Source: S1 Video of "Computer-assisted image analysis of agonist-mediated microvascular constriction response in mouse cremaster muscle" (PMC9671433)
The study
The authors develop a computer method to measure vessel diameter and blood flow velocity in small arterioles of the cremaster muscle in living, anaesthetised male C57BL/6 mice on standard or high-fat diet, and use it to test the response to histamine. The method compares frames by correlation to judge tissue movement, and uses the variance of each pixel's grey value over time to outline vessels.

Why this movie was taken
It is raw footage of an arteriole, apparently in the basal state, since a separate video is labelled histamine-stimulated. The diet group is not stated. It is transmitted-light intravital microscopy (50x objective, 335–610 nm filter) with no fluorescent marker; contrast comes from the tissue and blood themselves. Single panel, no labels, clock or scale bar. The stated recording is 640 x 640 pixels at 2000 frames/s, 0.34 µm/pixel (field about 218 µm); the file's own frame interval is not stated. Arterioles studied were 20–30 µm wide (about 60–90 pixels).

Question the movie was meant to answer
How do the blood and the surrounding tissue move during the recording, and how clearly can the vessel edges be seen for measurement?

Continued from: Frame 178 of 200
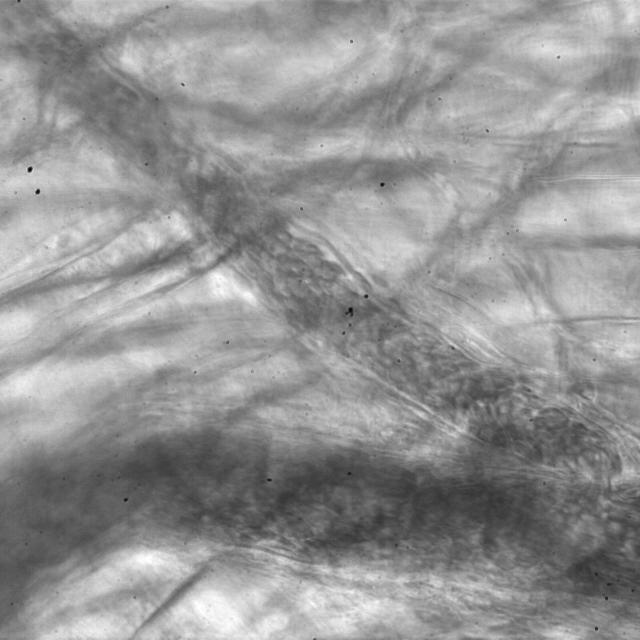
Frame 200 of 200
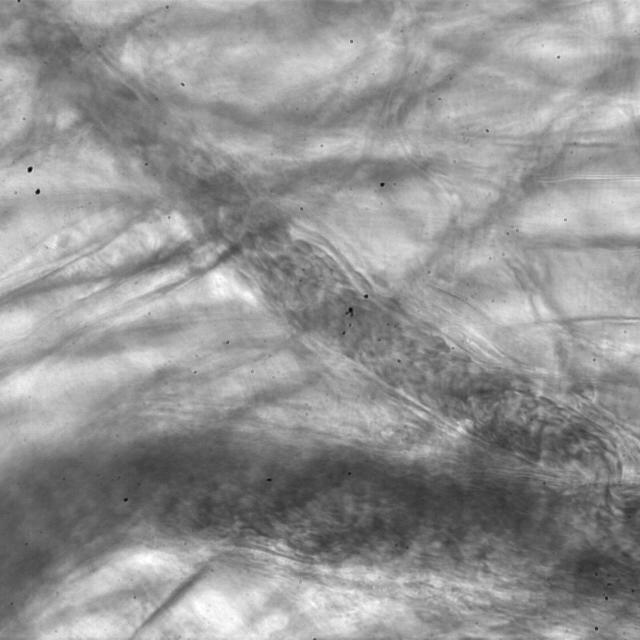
Blood keeps passing the bend into the branch while the wall holds its course. The oval outline is carried downstream at about 1 µm per frame as it flattens into dark, arched lines along the outer wall, gathers into a compact mass and then breaks into mottled cells, so it was an overlapping group of red cells. At the corner, close curved lines of entering cells persist, and by the end a dark line reaches about 10 µm back into the parent vessel.

Flow in both vessels is about 10–15% slower at the end than at the start: from 1.9 to 1.65 µm per frame in the parent upstream of the bend, and from 1.3 to 1.1 just past the bend in the branch. Calibre stays within about 1 µm, so local constriction does not explain this. If these are consecutive camera frames, the movie lasts only 0.1 s, probably less than or about one heartbeat, and falling pressure within a beat would fit; line scanning in cremaster arterioles resolves such pulses (PMC4059650). It is too short to judge slow tone or breathing motion.

Wall lines are clearest mid-vessel. Blood divides from the broader vessel into the oblique one and onward, so the broader vessel is a parent arteriole and the oblique one its branch.

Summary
Arterioles feed the cremaster muscle, and smooth-muscle tone sets their diameter and so their resistance. Two blood-filled vessels, dark because haemoglobin absorbs, stay perfused throughout: an oblique one roughly 25–30 µm wide and a broader one a little over 40 µm wide. Blood runs along the broader vessel, and at the bend part of it turns into the oblique one while the rest continues. A dividing stream identifies the broader vessel as a parent arteriole and the oblique one as its branch. The branch in turn sends blood into a side vessel near its far end, and a fine vessel about 7 µm wide outside its outer wall carries cells away and splits.

Red cells advance about 0.8–0.9 µm per frame along the branch, 1.3 µm just past the bend and 1.5–1.9 µm in the parent, or about 1.7, 2.6 and 3–4 mm/s if these are consecutive camera frames. Files of cells drawn out of the parent repeatedly align and break up at the bend (frames 69–86 and 117–128), and cell-poor gaps travel down the branch (frames 148–165). Flow slows by about 10–15% during the movie while calibre stays within about 1 µm.

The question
Answered for this short stretch. The blood moves steadily and in one direction in each vessel, and its pattern survives from frame to frame well enough to follow. Tissue motion is tiny: the strands and walls drift by less than about 0.2 µm in all 200 frames, and their sharpness shows no consistent change. If the frames are consecutive the movie lasts 0.1 s, too short to judge breathing or slow tone.

Edges are clear where moving cells meet still tissue. In the middle and lower branch, grey-value variance drops steeply at the wall, because even marginal cells keep moving at about half the mid-stream pace. Edges are weaker in the defocused upper branch and along the broader vessel's upper border. At the bend the lumens join, so no single vessel edge exists there.

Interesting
1. In the paper's histamine recording, apparently of the same field, the moving column in the branch is only about 6–8 µm wide in its middle and lower stretch, and the parent's about 30 µm. Both seem able to constrict, the smaller one more strongly, which agrees with both being arterioles. Confidence is fairly high for the narrowing; a continuous recording before and after histamine would show its time course.

2. Flow slows over the movie without a change in calibre. It could be part of a cardiac pulse, or a slower change upstream. Confidence is moderate for the slowing and low for its cause; a recording over several beats with an electrocardiogram would separate these.

3. Flow just past the bend is skewed: cells near the inner wall move about 0.4 µm per frame, against about 0.7 near the outer wall and 1.2 in mid-stream. Cell-poor gaps also tend to form on the outer side. Uneven sharing of cells and plasma at the junction (plasma skimming) could contribute, as could focus depth. Confidence is low; labelled plasma and sparse labelled red cells imaged at several depths would test it.

